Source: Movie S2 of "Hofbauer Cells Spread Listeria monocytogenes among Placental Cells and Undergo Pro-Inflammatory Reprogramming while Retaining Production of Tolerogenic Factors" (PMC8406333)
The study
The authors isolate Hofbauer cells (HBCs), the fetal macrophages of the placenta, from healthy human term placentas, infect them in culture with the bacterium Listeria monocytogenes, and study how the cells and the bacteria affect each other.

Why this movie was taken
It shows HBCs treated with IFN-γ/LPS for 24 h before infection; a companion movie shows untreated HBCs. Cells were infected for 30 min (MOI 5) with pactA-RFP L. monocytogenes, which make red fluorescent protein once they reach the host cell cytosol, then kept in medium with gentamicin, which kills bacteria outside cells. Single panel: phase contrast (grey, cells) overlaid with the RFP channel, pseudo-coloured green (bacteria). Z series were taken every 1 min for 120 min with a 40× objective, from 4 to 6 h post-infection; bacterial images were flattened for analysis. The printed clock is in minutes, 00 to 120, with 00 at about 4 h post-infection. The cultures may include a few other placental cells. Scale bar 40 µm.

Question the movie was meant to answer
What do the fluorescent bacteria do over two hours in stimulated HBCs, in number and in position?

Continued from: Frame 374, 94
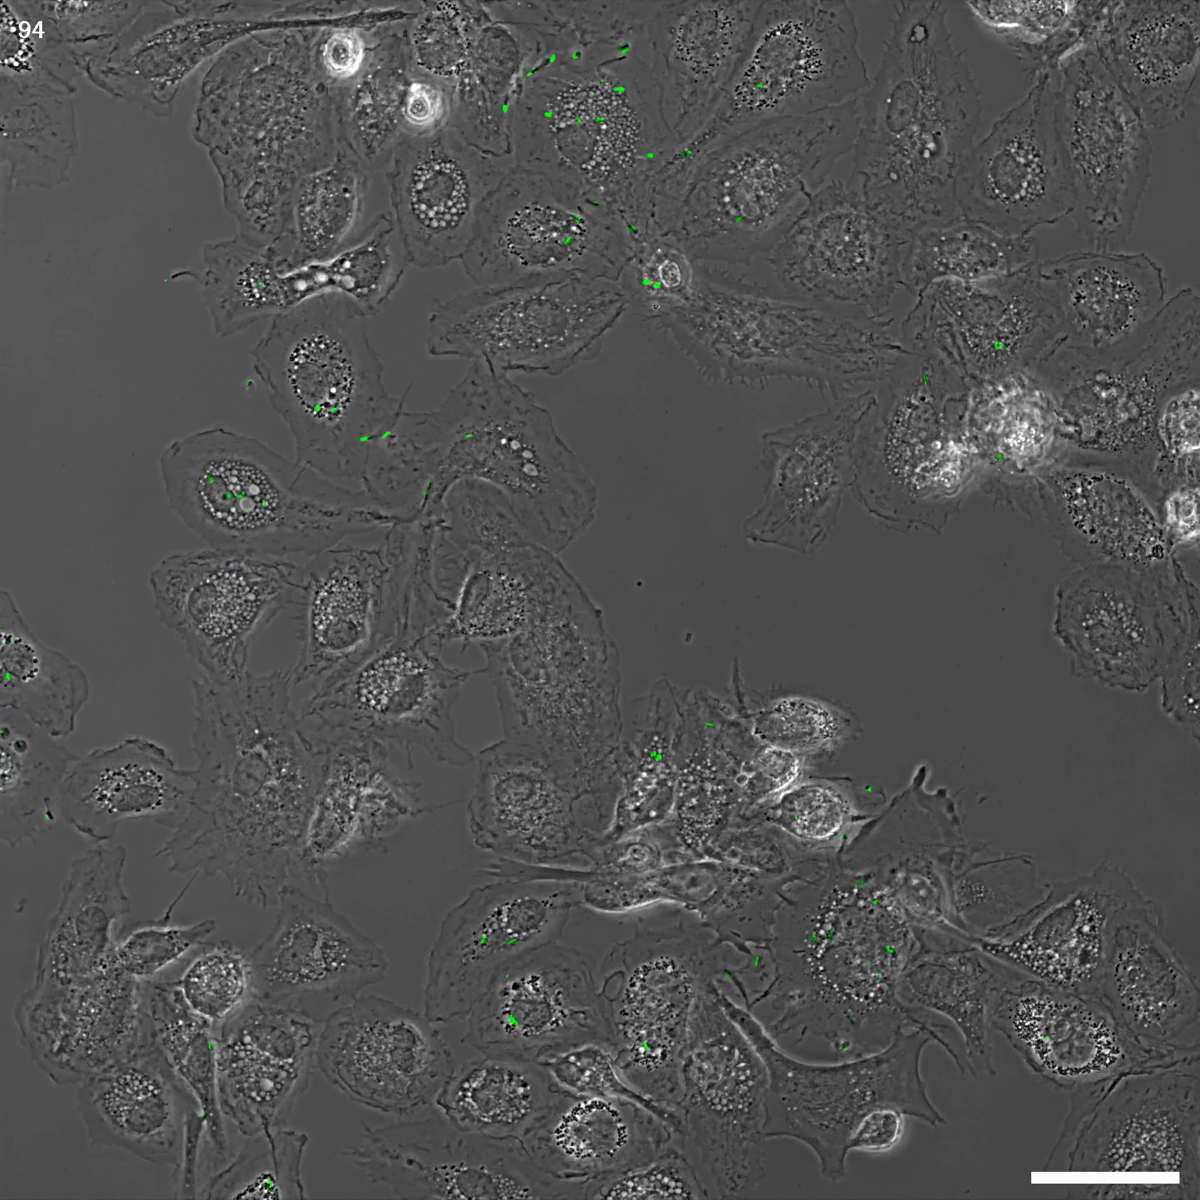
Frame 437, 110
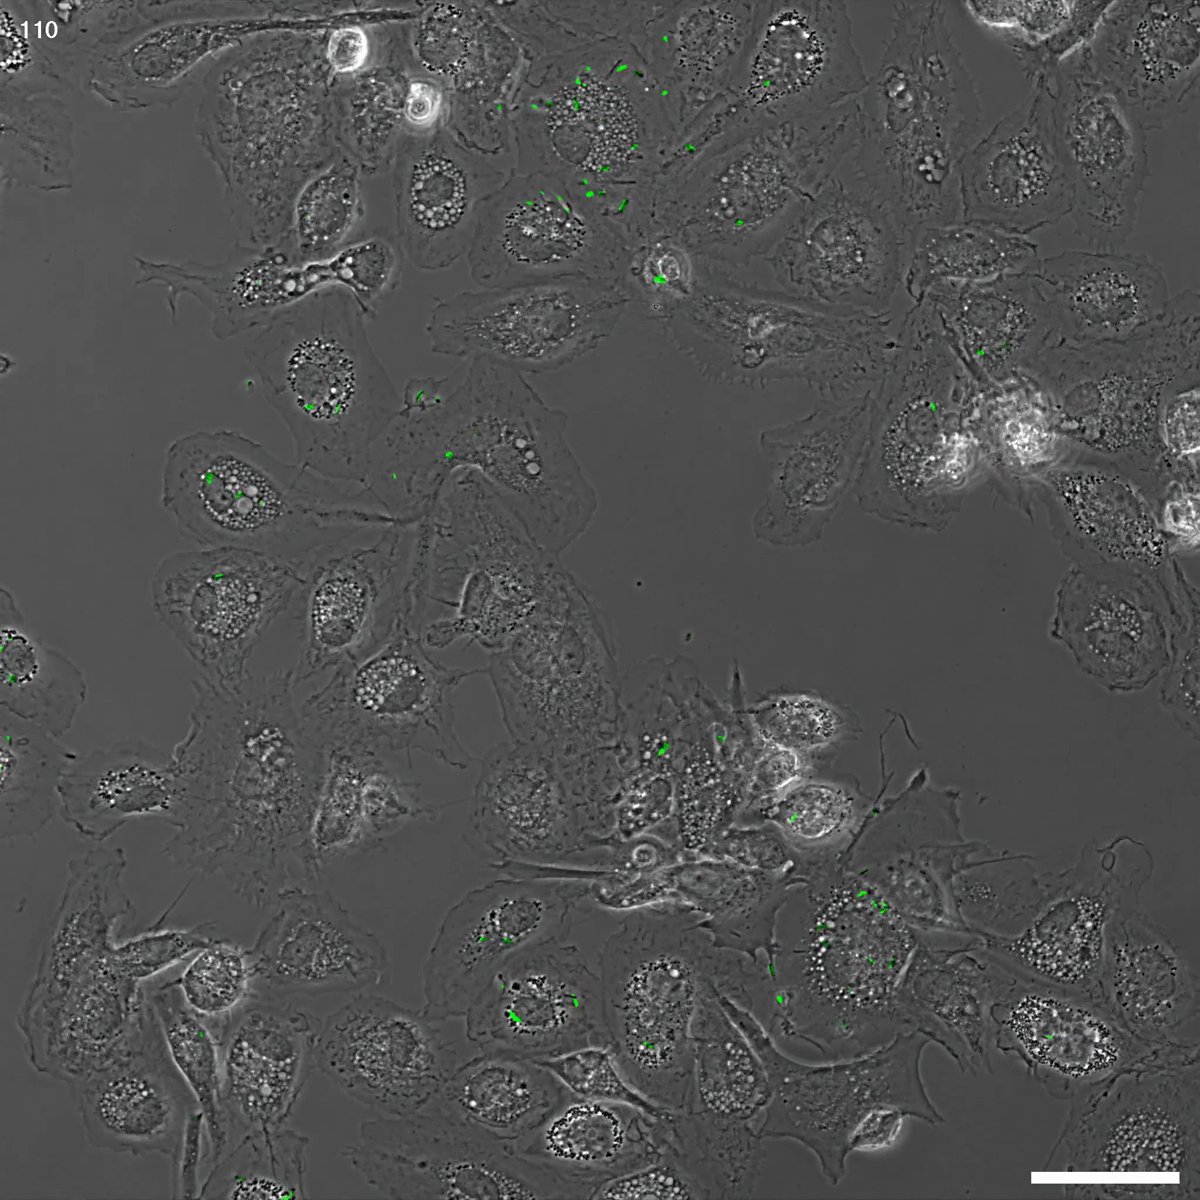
The rounded exporter and its spiky neighbour still support fast *Listeria* propulsion. From their border, an RFP-positive rod leads a dark stalk outward by clock 104 and advances about another 12 µm by 107, or roughly 4 µm per minute, consistent with continued ActA-driven actin assembly. The stalk then curls, with the rod still at its end at 108-109. At 110 a long, thin filament remains, kinked at its outer end, and the rod is out of sight; after a single minute, loss of focus is the simplest explanation. The small vacuolated cell at upper left keeps forked processes where a rod tipped its stalk.

At the upper margin of the large vacuolated neighbour on the left, rods move outward on dark stalks around 96-101 and now lie in a small, curled protrusion. This fits bacteria inside that cell being pushed out again, though the cell above touches the same spot. In the cell below the left-hand cell, a rod moves from the upper margin at 100 to the nucleus by 104 and stays there. With the repeated contacts seen since 27, spread is more likely than new reporter expression.

In the upper group, separate rods have roughly doubled since the start and their total RFP area has grown by about 40%. This fits modest local growth as well as clumps coming apart.

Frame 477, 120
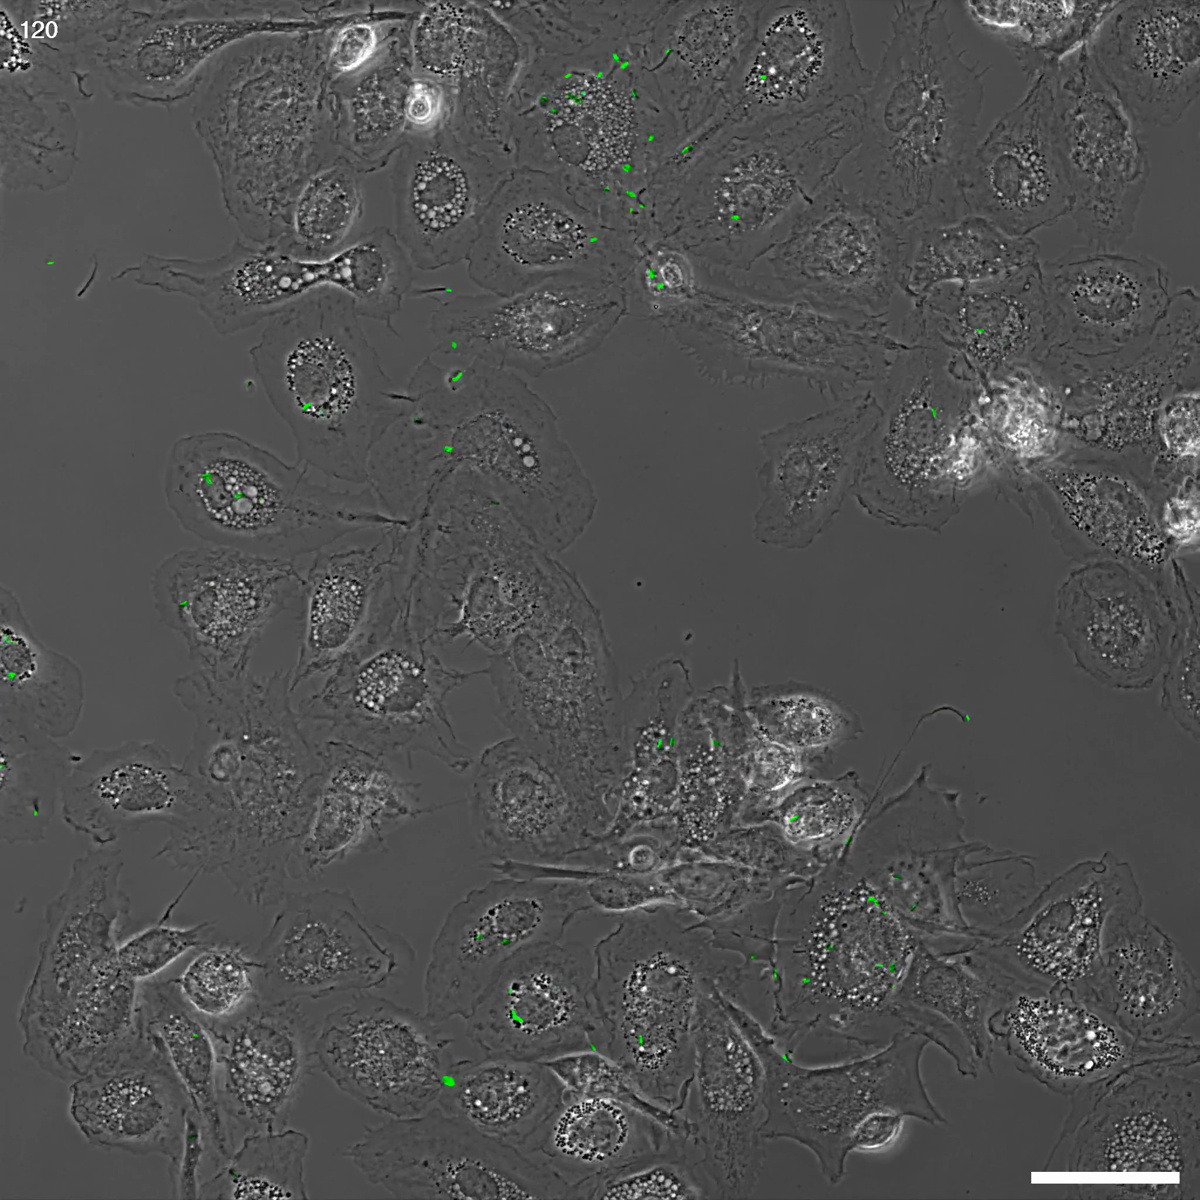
The primed Hofbauer cells end the two hours still exporting *Listeria*, with no sign of general clearance. At the rounded exporter's border, an RFP-positive rod reappears at the protrusion tip by 111. The protrusion loops, straightens by 116, then arcs again, with its rod about 40 µm out by 120. The dark segment behind the rod is probably its actin tail, while the thin thread reaching back may be membrane or ageing tail.

The small vacuolated cell at upper left now has a stalk fragment and a separate rod beyond its outer processes, and another rod-tipped stalk points toward its right-hand neighbour. In the upper group, rods line cell borders, and the one delivered at 75 is still beside its new host's nucleus.

Fluorescence itself now separates two fates. The two isolated rods on bare substrate have stayed in place while losing 90% or more of their RFP, and a stationary rod in an elongated cell below the lower gap faded in a similar way. Most rods in cells remain bright, so they are probably still making RFP and alive.

A bright RFP-positive body wanders about 40 µm between the lower-left cells from 115, dropping out of view on the way; a drifting clump fits best. Overall, dispersal remains clearer than growth: IFN-γ/LPS priming has not stopped these cytosolic bacteria from moving and spreading.

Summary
Hofbauer cells should kill engulfed microbes in phagosomes. *Listeria* that escape into the cytosol switch on the actA promoter, and the ActA protein recruits host actin for propulsion, so RFP marks mainly escaped bacteria. At clock 00 a minority of primed cells already held them, usually a few rods each. By 11, rods in the upper broad cell had scattered from its centre, and at 12-15 one entered the elongated neighbour. From 18, rods led dark, probably actin-rich stalks out of the lower-right broad cell. The rounded exporter and several other cells then did the same, mostly at 4-13 µm per minute. Most protrusions stayed joined to the cell by a thin thread, then bent, swung or fell back; a few left pieces behind. Further rods ran into neighbours at 24, 75-79 and 90-93 and stayed there. At 120 a protrusion from the exporter's border still carried its rod about 40 µm out. Most hosts kept ruffling and turning over vacuoles. The elongated cell that had gained rods contracted around 30 and stayed compact.

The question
For position, the answer is clear: many rods move through the cytosol, reach cell borders and leave on protrusions, while others barely move. Several rods can be followed into a neighbour, where they settle beside the nucleus or among vesicles, so spread is strongly supported although overlap is not formally excluded. For number, the rise is modest. Separate RFP-positive bodies go from about 43 to nearly 70 by clock 60 and then level off, but total RFP area stays roughly level, so much of the rise is clumps coming apart. The upper group gains about 40% in area at its peak and the left-hand cell goes from one rod to about five, while other cells lose rods or signal. Measured the same way, the companion untreated movie goes from about 16 bodies to 36 and its RFP area more than doubles, with rods that also move and ride protrusions. This suggests that priming slows growth but not motility. It rests on one field each, with different starting loads. Focus and export blur the counts, fading RFP lowers the area, and bacteria not expressing RFP are unseen.

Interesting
1. Movement without matching growth. In an epithelial line, cytosolic *Listeria* doubled in about 80 minutes (PMC11838505, a preprint), which would give nearly threefold in two hours. The untreated cells come near that and the primed cells do not. In human macrophages, IFN-γ limits bacterial replication by exporting iron (PMC7723272), so priming may starve division yet spare actin assembly. Fairly sure of the mismatch, unsure of the cause. Test: track single bacteria with a division reporter in primed and untreated cells, with and without added iron.

2. Two kinds of stationary bacteria. Two rods on bare substrate, and one beside a nucleus in an elongated lower cell, lose about 90% of their RFP or more, probably because bleached protein is not replaced. In a granule-ringed cell at lower centre, clumped rods also stay beside the nucleus throughout, yet keep their brightness and slightly enlarge after 90. They are therefore probably alive but confined, by a vacuole or by failure to recruit actin. Sure of the difference; the cause is a guess. Test: stain for LAMP1, LC3, ubiquitin and F-actin, with a viability reporter.

3. Tethered export onto bare substrate. Where no neighbour is available, rods go 30-40 µm out and can come back, in one case about 28 µm in four minutes. Membrane might shield them from gentamicin, which would let the host retrieve or hand on live bacteria. Fairly sure of the return, unsure of survival. Test: membrane and actin reporters, an ActA-deficient strain, and uptake by added uninfected cells.

